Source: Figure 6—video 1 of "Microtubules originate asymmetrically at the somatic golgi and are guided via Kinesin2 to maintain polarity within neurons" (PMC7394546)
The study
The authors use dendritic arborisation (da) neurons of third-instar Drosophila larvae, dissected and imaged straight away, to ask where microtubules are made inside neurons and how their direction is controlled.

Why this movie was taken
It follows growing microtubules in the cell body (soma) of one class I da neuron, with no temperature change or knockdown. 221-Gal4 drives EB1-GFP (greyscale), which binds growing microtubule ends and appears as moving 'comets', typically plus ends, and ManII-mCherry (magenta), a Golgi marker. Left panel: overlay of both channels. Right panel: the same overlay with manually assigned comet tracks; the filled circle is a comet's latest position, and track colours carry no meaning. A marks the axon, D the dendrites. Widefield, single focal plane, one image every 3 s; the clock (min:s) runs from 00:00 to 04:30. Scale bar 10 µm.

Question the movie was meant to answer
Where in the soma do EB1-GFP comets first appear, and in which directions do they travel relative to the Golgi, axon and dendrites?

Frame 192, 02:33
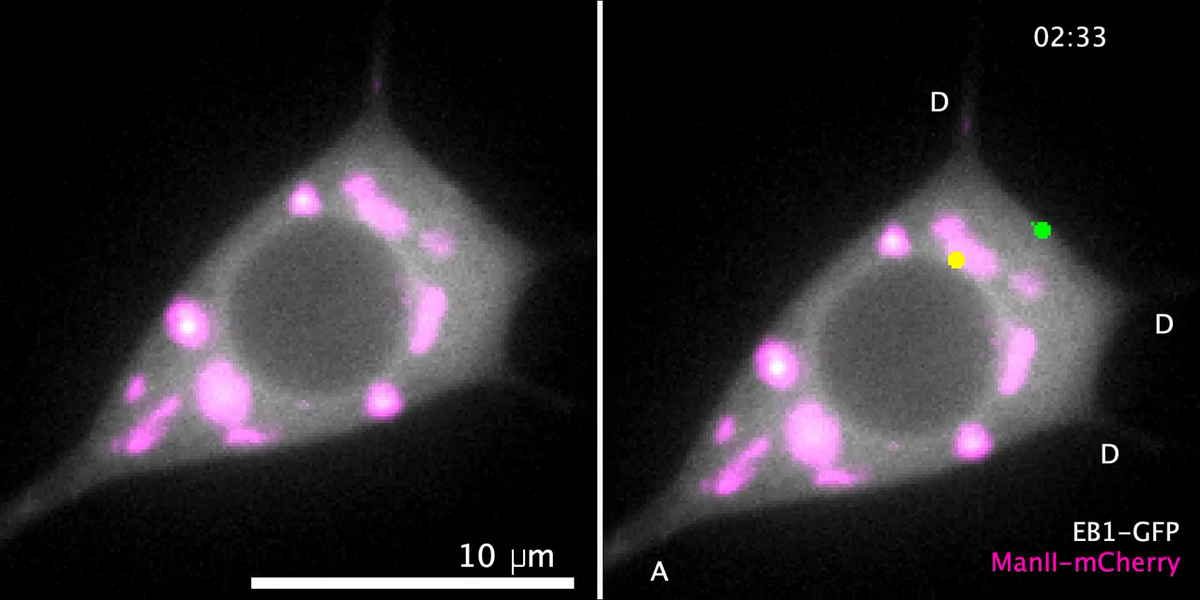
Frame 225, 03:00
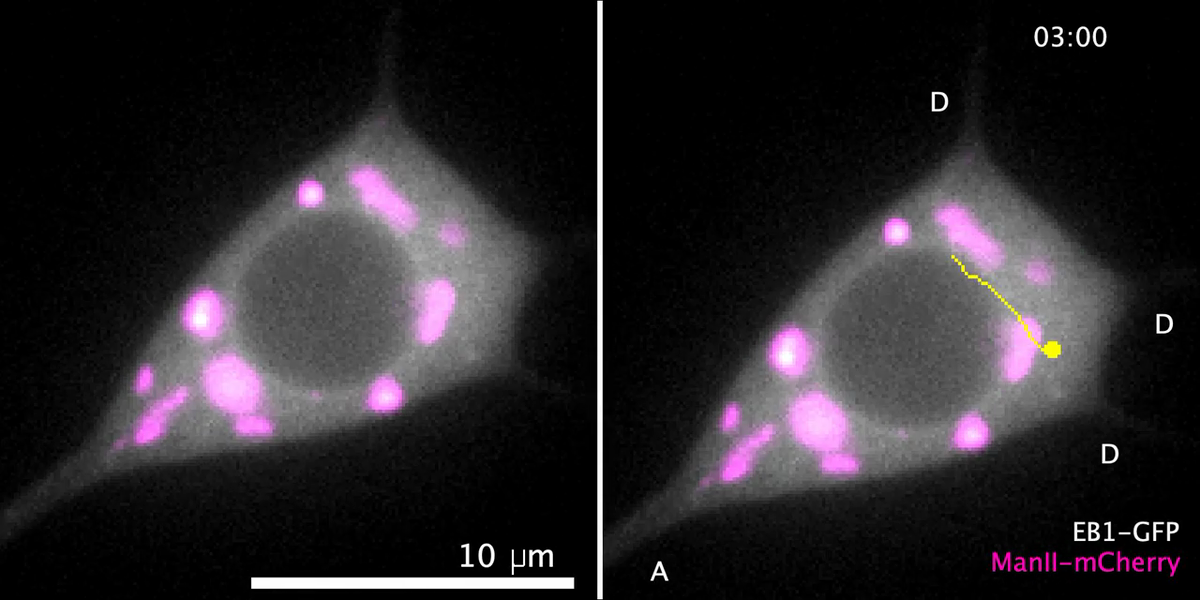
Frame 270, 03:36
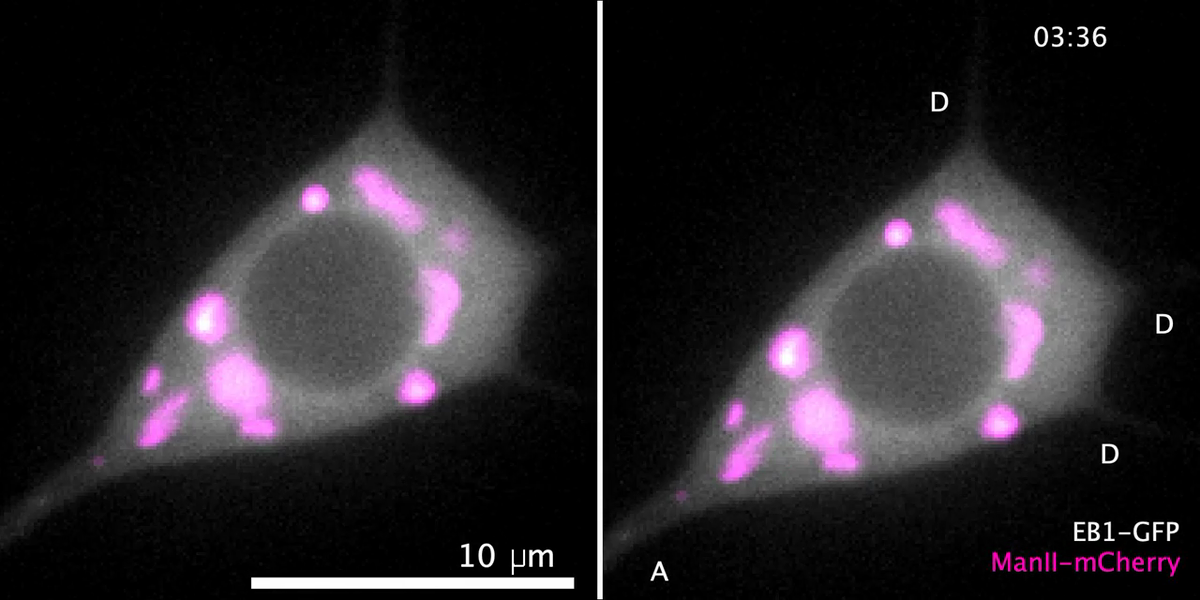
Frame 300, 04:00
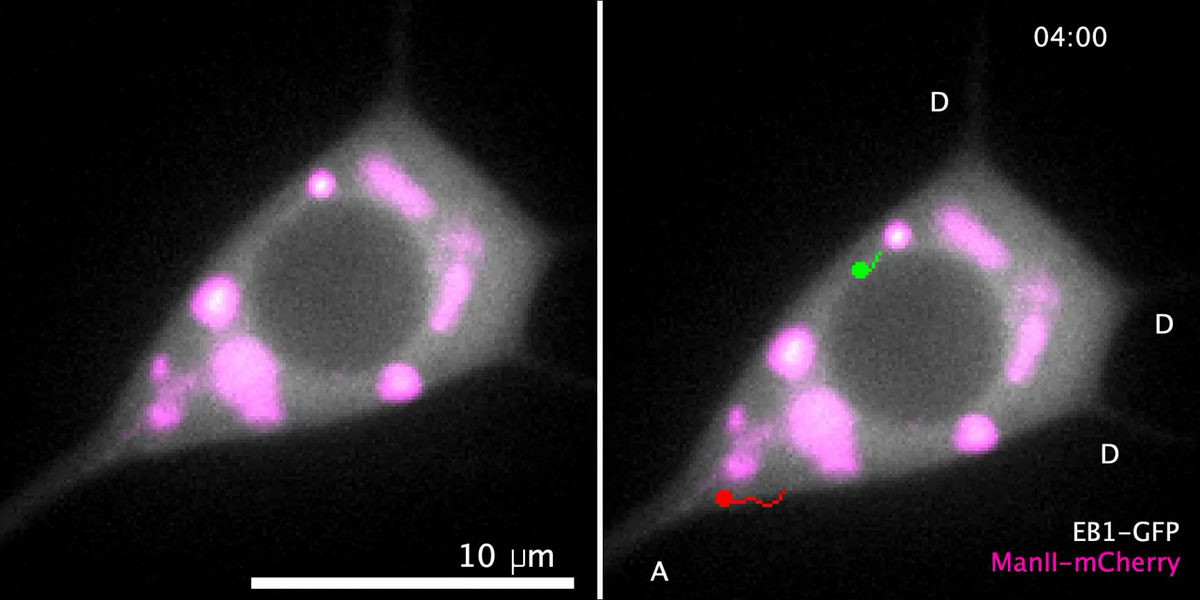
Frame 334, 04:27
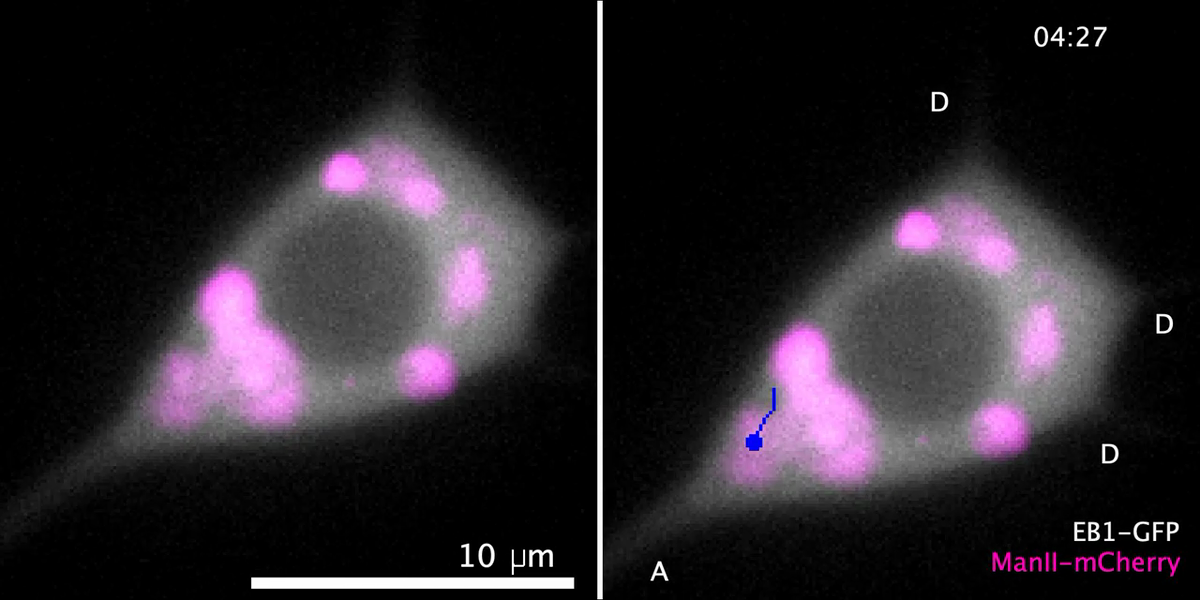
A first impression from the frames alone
A Golgi-free spot on the dendritic margin starts growth twice at almost the same place. The growing end first marked at about 02:30-02:33 and the one first marked at 04:03-04:06 begin within roughly 0.5 µm of each other in the registered track panel, about 90 s apart. Both follow the margin toward the middle dendrite. Neither start abuts visible ManII signal. The first margin comet also passed this place at about 00:15-00:21. Inference: this is either a non-Golgi nucleation site or, perhaps more simply, a stable microtubule or lattice site from which growth is rescued after shrinkage. Repetition has been used to support Golgi-linked nucleation, so repetition without Golgi weakens that argument.

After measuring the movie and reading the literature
Two growth starts coincide; cause undecided
In one fly nerve cell body, two growing microtubule ends are first marked about 0.1 µm and 93 s apart at an edge spot without visible Golgi, but two events cannot separate a reused start site from coincidence or from ends that grew in from elsewhere.

Repeated growth from one place is often read as a nucleation site. The first reader saw two growing ends start at the same Golgi-free margin spot and asked whether this weakens the Golgi argument. What would decide it comes first: tests for shrinkage, nucleators and Golgi in 3D cannot be run on this movie, and a direct path into the spot was looked for and not found.

The observation is there: 2 starts at 1 spot in 1 cell. The authors' dots put them at 150 s and 243 s, 0.12 µm apart, within registration error. Both comets are visible in untracked EB1-GFP after alignment to the margin. The first stands out at once; the second rises above noise only at 246 s, 0.18 µm from the first. No ManII shows within about 0.9 µm, but the display clips weak ManII and only one plane was imaged.

Is this closer than chance? The tests disagree. Across all 32 starts, five pairs lie within 0.25 µm and about four are expected; Fig 7 video 1 also shows no excess. I first read this as chance. A power check argues against that reading: the test finds a planted two-start site only about 7% of the time, and does not flag the authors' own repeated Golgi stack. Restricted to starts over 0.8 µm from Golgi (n=6), or to the margin itself, P is 0.02-0.03, but that area was chosen after seeing the pair. So chance is neither shown nor excluded.

A first mark need not be a birth. A strong comet from the upper dendrite at 111-132 s was never marked. A weaker one precedes the first start, and a Golgi-edge comet stops 0.9 µm short, 15 s before the second. Neither can be followed across its gap, so continuation is inferred.

My estimates: coincidence or late visibility 50%, regrowth of one stable microtubule 28%, Golgi-independent nucleation 12%, hidden Golgi 8%, tracking error 2%. In the cold-recovery movie one pair of non-Golgi starts lies 0.2 µm apart, but beside a Golgi stack, so it is not a clean repeat.

The paper already reports non-Golgi starts and names augmin, regrowth and focal plane. Soma nucleation by augmin is known in mammalian neurons; augmin is reported as largely dispensable in class I da neurons. What is left is one pair in one cell. It does not weaken the Golgi argument, which also rests on cold recovery, but it shows that a few repeats are hard to interpret anywhere in the soma.

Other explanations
(a) Regrowth of one stable margin microtubule at a fixed site, about 28%. For: same place, same direction, earlier comet on the route, local P about 0.02. Against: only 2 events; EB1 cannot show shrinkage. (b) Golgi-independent nucleation or anchored minus end, about 12%. For: augmin-dependent soma comets in mammalian neurons; authors raise augmin. Against: augmin reported largely dispensable in class I da neurons (abstract); no nucleator imaged here. (c) Golgi out of plane or below display threshold, about 8%. For: single plane, clipped ManII. Against: nothing appears there as focus drifts. (d) Tracking or registration error, about 2%. Against: comets visible in raw GFP; though blue's first mark is at noise.

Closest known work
Nearest: PMC7394546 (source, passages opened): same cell type and movie; already reports non-Golgi starts and the alternatives. Left as new: only this one pair and its chance tests. PMC4947180 (passages opened): gamma-tubulin or augmin depletion lowers EB3 comet density in mammalian neuron somas; no repeated site in the passages read. PMC11128279 (passages opened): augmin in da neurons, largely dispensable in class I; about dendrites. PMC11128282 (abstract only): augmin in class IV neurons. PMC4943857 (abstract only): Patronin/Shot cortical foci template regrowth in the fly oocyte; different cell. PMC6438692 (abstract only): Patronin in da dendrites.

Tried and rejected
My first conclusion, that chance explains the pair, was withdrawn: the power check shows the whole-cell test would miss a true two-start site over 90% of the time. It also does not flag the authors' own repeated bottom-right Golgi stack (three starts, 0.15-0.20 µm apart; triplet test P 0.11-0.14 for one or more). Removing the first 0.5 µm of each route changed little. First registration left margin bands and was replaced; a check returned nothing. Kymographs showed no continuous path into the spot. Fig 7 tracks were linked automatically, so some pairs there may be breaks in one track.

